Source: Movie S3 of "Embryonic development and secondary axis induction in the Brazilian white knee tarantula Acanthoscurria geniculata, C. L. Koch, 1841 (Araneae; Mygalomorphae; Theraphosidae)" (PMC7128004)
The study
The author describes tarantula development in fixed and live embryos, mainly in Acanthoscurria geniculata. Very early eggs of a second tarantula species, Brachypelma albopilosum, were also filmed for comparison.

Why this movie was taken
It is part of the basic description of the earliest development (stage 1, when nuclei with their surrounding cytoplasm, called cleavage energids, start to divide in the centre of the egg). It is a magnified view of a central region of another movie (Movie S2), which shows B. albopilosum from the side, starting at early stage 1, around 24 h after egg deposition. No treatment and no fluorescent marker are mentioned; the image shows the natural appearance of the egg. Embryos were glued to a membrane, covered with oil and imaged via a 45-degree mirror on a Zeiss AxioZoom.V16 at about 25 °C. Single panel; the printed clock runs from 0 to 2535 min (170 frames, so about 15 min apart). No scale bar is given for this crop.

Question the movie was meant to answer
Does the appearance of the egg surface change during early stage 1, and if so how and when?

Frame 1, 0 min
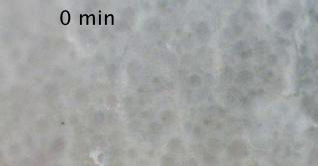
This is the surface of a very early tarantula egg, about a day after laying, when a thin egg envelope and a film of peripheral cytoplasm (periplasm) cover a large mass of yolk. Spider eggs store their food as membrane-bound yolk spheres and begin development deep inside. There, nuclei wrapped in islands of cytoplasm, the energids, divide without cutting the whole egg into cells, and in spiders generally they later travel outward through the yolk to populate the surface. Until they arrive, the surface can change only through its own cytoplasm, cortex and yolk, perhaps prompted by signals from within. The movie asks whether this outer layer reorganises while cleavage is still central, and when.

At the start, the periphery looks unevenly organised. Rounded, darker bodies of very different sizes, most likely yolk spheres, lie scattered and blurred beneath a pale, hazy layer, which could be periplasm, fine yolk or the envelope scattering light. Paler streaks run between groups of them, and may be folds in the envelope or thicker cytoplasm. No energid can be recognised: the dark discs vary too much in size and lack the pale, star-shaped cytoplasm expected of one. With no label, nuclear divisions inside cannot be followed here.

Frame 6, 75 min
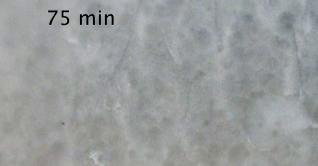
The egg's own surface is probably starting to fold, while the yolk beneath it loses some of its visible pattern. Several thin, dark, nearly parallel creases, faint or absent at the start, sharpen and lengthen stepwise from about 30 min, some beside a pale flank as a shallow groove would have. They could be wrinkles in the egg envelope, but a shrinking egg is a poor explanation: in the wider film of this egg the outline keeps its width over this time, and no gap opens beneath the covering. Grooves in the cortex and periplasm are therefore likelier, though mounting tension could still crease the envelope.

Over the same period many of the rounded yolk bodies become less distinct, although a large dark one near the edge persists in place. The spheres may be sinking or shifting, or the periplasm over them may be becoming more opaque; a small change in focus could add to the blur. The broad pale streaks and patches hold their positions, so there is no large-scale flow of the surface. No energid has come into view, so this change does not require nuclei to have reached the surface.

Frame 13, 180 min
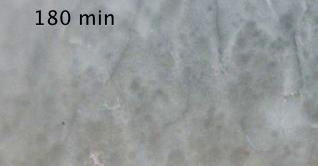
The egg surface keeps folding along the same lines, while the yolk just beneath it rearranges locally. The existing creases darken gradually, and the one in the upper middle deepens from about 90 min into a sharp groove with a pale flank. A fainter, curved crease also appears in the centre after about 120 min. The egg's outline in the wider film still does not shrink, so slack covering is not needed to explain this; the cortex is probably folding inward along set lines. A surface speck and the large pale patch stay in place, so the layer buckles without sliding.

The earlier loss of yolk pattern was not a lasting trend: several rounded bodies are distinct again, including one left of centre that emerges by about 105 min and then stays put. Yolk spheres are probably rising, sinking or jostling beneath the periplasm, although varying clarity of that layer could also reveal or hide them. No energid is recognisable, and the surface has not yet taken on a regular, uniform pattern.

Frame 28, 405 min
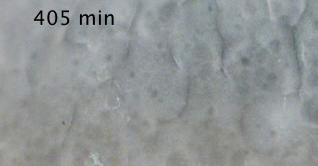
The egg surface is still furrowing, and the yolk beneath it is slowly being re-sorted. The curved central crease lengthens and darkens steadily through the interval into an arc around a smooth, gently bulging lobe. A neighbouring short crease sharpens and gains a pale flank, and another deepens near the surface speck, which stays in place. These furrows are open-ended and uneven, so they do not yet enclose anything. They keep to the lines of the earlier creases, as expected if the cortex is progressively drawing inward along them.

Within the central lobe, blurred mottling gives way to a finer-grained layer holding a few small, dark bodies. On its far side, one body becomes compact and dark by about 300–330 min and then persists. Probably larger yolk spheres are sinking or breaking up, or periplasm is spreading over them. The body I described as staying put left of centre fades by about 300 min. None of the dark bodies shows the pale cytoplasmic halo expected of an energid; in companion films of this species, small dark points within the surface blocks are where strands from deep energids attach to the cortex, so the compact ones need not be yolk.

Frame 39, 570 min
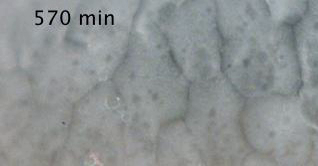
The egg surface is now dividing into adjoining lobes, roughly 150–200 µm across, as separate furrows link into a partial polygonal network. The furrows deepen gradually until about 510 min, and then change speeds up sharply: the surface is being remodelled about twice as fast by 540–570 min as near 400 min. The central arc becomes angular as another lobe defines its lower edge, and by 570 min the upper furrows have extended to meet their neighbours at three-way junctions. The pale bulge gains a sharp, rounded border.

Passive wrinkles need not join into polygons, and the pale flanks of several creases have faded while the dark boundaries remain. More likely the cortex and peripheral yolk are drawing into rounded blocks, perhaps by cortical contraction. The acceleration is not confined here: in the wider film of this egg it starts on the lower flank at about 440 min and moves up to this region, so something is probably spreading through the cortex. In the related Acanthoscurria, such polygonal cortical fields exist before energids reach the surface; in spiders generally, arriving nuclei unite with portions of cortical cytoplasm before membranes enclose them (PMC9574639).

The lobes differ in size and several contain multiple dark bodies, with no recognisable energid, so these are probably cortical fields without nuclei, not finished cells.

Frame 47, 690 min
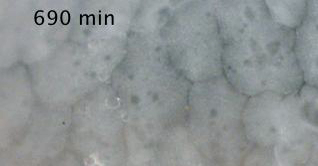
The egg surface goes through its fastest remodelling so far, from about 540 to 650 min, as lobes round up and parts of the new network are replaced. By 585–600 min the lower edge of the large right-hand lobe closes into a continuous, scalloped boundary. The long, nearly straight furrow beside it bends as the lobes bulge, and the left-hand border around a broad lobe sharpens by about 645 min. Meanwhile the lower part of the central arc fades, so some furrows are lost while others form. Such rapid exchange fits a burst of cortical contraction better than passive wrinkling. It is probably the local passage of an egg-wide event, because the wider film shows the peak of change moving up this egg and a comparable burst in the neighbouring egg slightly later.

Within the large right-hand lobe, the broad, dark mottled patch breaks up or sinks from view stepwise and is no longer distinct by about 675 min, leaving smaller, discrete bodies. In the central lobe, one body becomes small and dark by about 600 min and then stays in place. The patch was probably yolk. The compact, fixed bodies may instead be attachment points of strands that link deep energids to the cortex, which appear as small dark points within these fields in companion films of this species. No energid is itself recognisable, so the blocks need not be cells with their own nuclei.

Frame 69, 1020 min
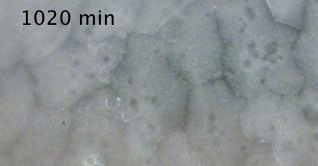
The egg's outer layer is calming after its burst, but still repacking its blocks: rounded outlines become more angular, and parts of the network are rebuilt. The lobe at the upper right loses its rounded lower edge by about 855 min and meets its neighbours at a pointed corner. The central lobe gains a distinct upper border from about 855 min, and the arched furrow to its lower left sharpens. Straighter edges suggest that neighbouring blocks are pressing together or that their shared boundaries are under tension.

The large right-hand lobe changes most. Its smooth outer border becomes interrupted and indented, its lower border softens, and by 1020 min a smooth small lobe bulges within its lower corner. Local contraction or yolk regrouping could cause this; it need not be cell division.

The coarse mottling toward the lower left clears during this interval, so yolk spheres there have probably withdrawn from just beneath the surface or been covered by cytoplasm. In contrast, many small, compact bodies keep their places within the blocks, as expected if they are fixed to the cortex, for example as attachment points of energid strands; yolk spheres held locally remain possible. Still no recognisable energid appears.

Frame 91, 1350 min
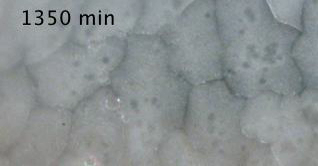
The egg surface is now consolidating its polygonal blocks more than making new ones. The large right-hand lobe absorbs the small bulge in its lower corner: the bulge's inner edge fades by about 1125–1185 min, leaving one broad block with a more continuous outer border. This reversal argues that the bulge was a temporary deformation of cortex or yolk, not a daughter cell.

Elsewhere, boundaries become more complete. The lower-left block gains a clearer upper edge by about 1185 min, and the upper central lobe acquires a continuous, rounded left border around 1290 min, where a small rounded swelling had blurred it. The main junctions hardly move, so the network is probably settling under balanced cortical tension, with local adjustments continuing.

Many dark bodies keep their arrangement within the blocks, so the layer that carries them is not circulating. Compact bodies this steady are more likely tied to the cortex, perhaps where energid strands attach, than free yolk spheres. No energid is recognisable, so the blocks still cannot be equated with nucleated cells.

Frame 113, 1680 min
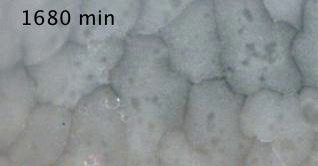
The egg surface keeps its polygonal network, but enters a second, weaker burst of remodelling, in which several blocks round up again, mostly from about 1560 min. The large right-hand block trades its sharply pointed upper corner for a swollen shoulder with a notch beside it. The pale block below it gains a smoother domed top, and a small block at the lower centre acquires a clear, arched border. Separate blocks bulge together while the main junctions hardly move, and the wider film shows the same quickening across much of this egg. A coordinated change in cortical tension is therefore likelier than separate local adjustments. This burst begins about a thousand minutes after the first; whether it follows a nuclear cycle deep inside is a guess.

The dark bodies in the right-hand block keep their grouping, so the layer holding them is not being stirred. Several in the left-hand block dim by 1680 min without moving away, which suggests that the cortex there lifts or thickens slightly over them, or that they sink a little. No energid is recognisable, and no block visibly divides.

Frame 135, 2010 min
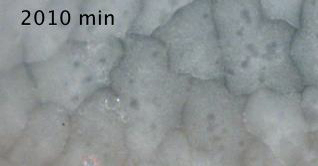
The egg surface passes the peak of its second burst at about 1690–1750 min and then quietens, while some furrows in its centre relax. The lower-middle block first rounds up, with a sharp outline until about 1845 min. Its boundary with the central block then softens, losing roughly half its depth of shading by 2010 min, while the dark groove above it gives way to a paler, irregular edge. The pale block beside it also loses its distinct lower border. Boundaries around the large right-hand block stay sharper, so the softening is local and not a general loss of focus. Probably cortical tension eases there after the burst, or peripheral yolk refills the grooves. Boundaries that can fade this way need not be complete cell membranes.

In the left-hand block, the bodies that had dimmed darken again in the same places, mostly by about 1845 min. Their dimming was therefore reversible, consistent with small changes in depth or overlying periplasm as the burst passed. Several fixed bodies per block and no clear pale haloes argue against energids at the surface; strand attachment points or yolk spheres fit better.

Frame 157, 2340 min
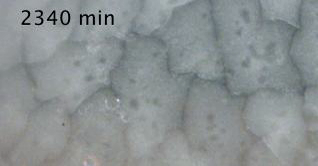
The egg surface is otherwise quiet, and tightens some of the furrows that had just relaxed, so individual boundaries can weaken and recover. The boundary between the lower-middle and central blocks stays faint until about 2160 min, then returns along nearly the same line, regaining roughly two thirds of its earlier contrast by 2340 min, when the groove above it also darkens. The left-hand block regains a crisp, angular lower edge, and the pale block a clearer lower border. Meanwhile, the arched upper-left edge of the upper central block blurs late in the interval, so the furrows are not all sharpening together. Probably cortical tension or the packing of peripheral yolk varies locally while the underlying partitioning persists.

In the left-hand block, three dark bodies hold their places while the lowest fades from view by about 2280 min; another has become distinct in the central block. Small changes in depth or cover fit best, and the fixed positions again suit attachment to the cortex. No energid is recognisable, so the polygons still do not demonstrate nucleated cells.

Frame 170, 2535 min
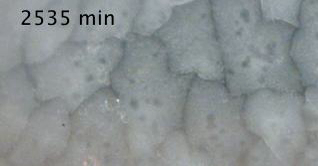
The egg surface is holding its polygonal network through the end of the movie, with only slight local reshaping. The main junctions stay put. The upper central block's lower edge draws into a clearer notch beside a rounded shoulder, probably through small changes in cortical tension or peripheral yolk packing. No block visibly divides.

The three dark bodies in the left-hand block again keep their arrangement, and a faint shadow returns near where the lowest had faded. The bodies in the lower-middle block blur in place. Compact bodies that stay fixed within each block for many hours are probably points where strands from deep energids attach to the cortex, as described for this species in companion films; yolk spheres varying in depth or cover remain possible for the larger, blurred ones.

Overall, the movie shows that the surface does change: from unevenly mottled and creased to partitioned, with a network linking up by about 570 min, rearranging rapidly to about 650 min, and then remodelling without being lost. No energid is recognisable at any point, so the fields form before nuclei arrive here. Whether central nuclear divisions trigger the partitioning, or whether membranes separate the blocks, cannot be settled from surface appearance alone.

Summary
The tarantula egg holds a large yolk mass beneath a thin cytoplasmic periphery and envelope. Nuclei begin dividing deep inside, so early surface changes must come from cortex, periplasm, yolk and covering. At 0 min the periphery is mottled with blurred bodies, probably yolk spheres. Creases sharpen from about 30 min and deepen along the same lines into furrows around bulging lobes by 405 min, while the egg's outline does not shrink. Furrows link at three-way junctions by about 570 min, during a rapid burst of remodelling (about 540–650 min) that replaces some furrows and rounds the blocks. The coarse mottling then largely clears, and by 1020 min angular blocks 150–200 µm or so across fill much of the view. The layout persists to 2535 min, through a second, weaker burst (about 1560–1900 min) and the fading and return of a central boundary. Compact dark bodies keep their places within blocks and are probably where strands from deep energids attach to the cortex. Cortical tension probably shapes the network. No energid is recognisable and no block visibly divides.

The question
Yes, the egg surface changes during early stage 1. It goes from irregularly mottled (0 min), through isolated creases and lobes (405 min), to linked furrows (about 570 min) and a polygonal network (1020 min) that lasts, with remodelling, to 2535 min. The transition is not evenly gradual: slow furrowing over the first 8–9 hours gives way to roughly two hours of rapid change, then settling until about 17 hours. The wider film shows that the whole visible egg takes part, but not all at once. The movie answers whether and when clearly, but how only partly: furrows deepen, join and adjust, but the force behind them is not visible. Energids are not seen at this surface, and in the wider film they reach it only around 4000 min, and only in the lower two thirds of the egg, so the blocks are best read as cortical fields formed ahead of the nuclei. It cannot show whether membranes separate them.

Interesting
First, the burst of remodelling sweeps the egg. In the wider film its peak moves from the lower flank at about 440 min to near the top at about 620 min, roughly 9 µm/min in projection; the neighbouring egg peaks later, at about 600–740 min, without the same simple direction. A contraction signal may travel through the cortex. I am confident of the timing, but not of the cause. Labelled actin and myosin, or a local block of contraction, would test it.

Second, a second burst peaks about 19 hours after the first (near 1690–1750 min here, and about 1800–2100 min in the neighbour), yet no block subdivides. The bursts might follow nuclear cycles deep inside without dividing the fields. That link is a guess; counting nuclei in eggs fixed before and after each burst would test it.

Third, the boundary between the central and lower-middle blocks loses more than half its contrast by about 2100 min and regains much of it by 2535 min along nearly the same line, while compact dark bodies stay fixed within blocks. An underlying partition may remain while groove depth varies, with the cortex tethered from below by energid strands. The persistence is clear; the tether is inferred from companion films. Optical sections with labelled membrane and microtubules, plus injected dextran to test whether dye crosses, would distinguish these possibilities.

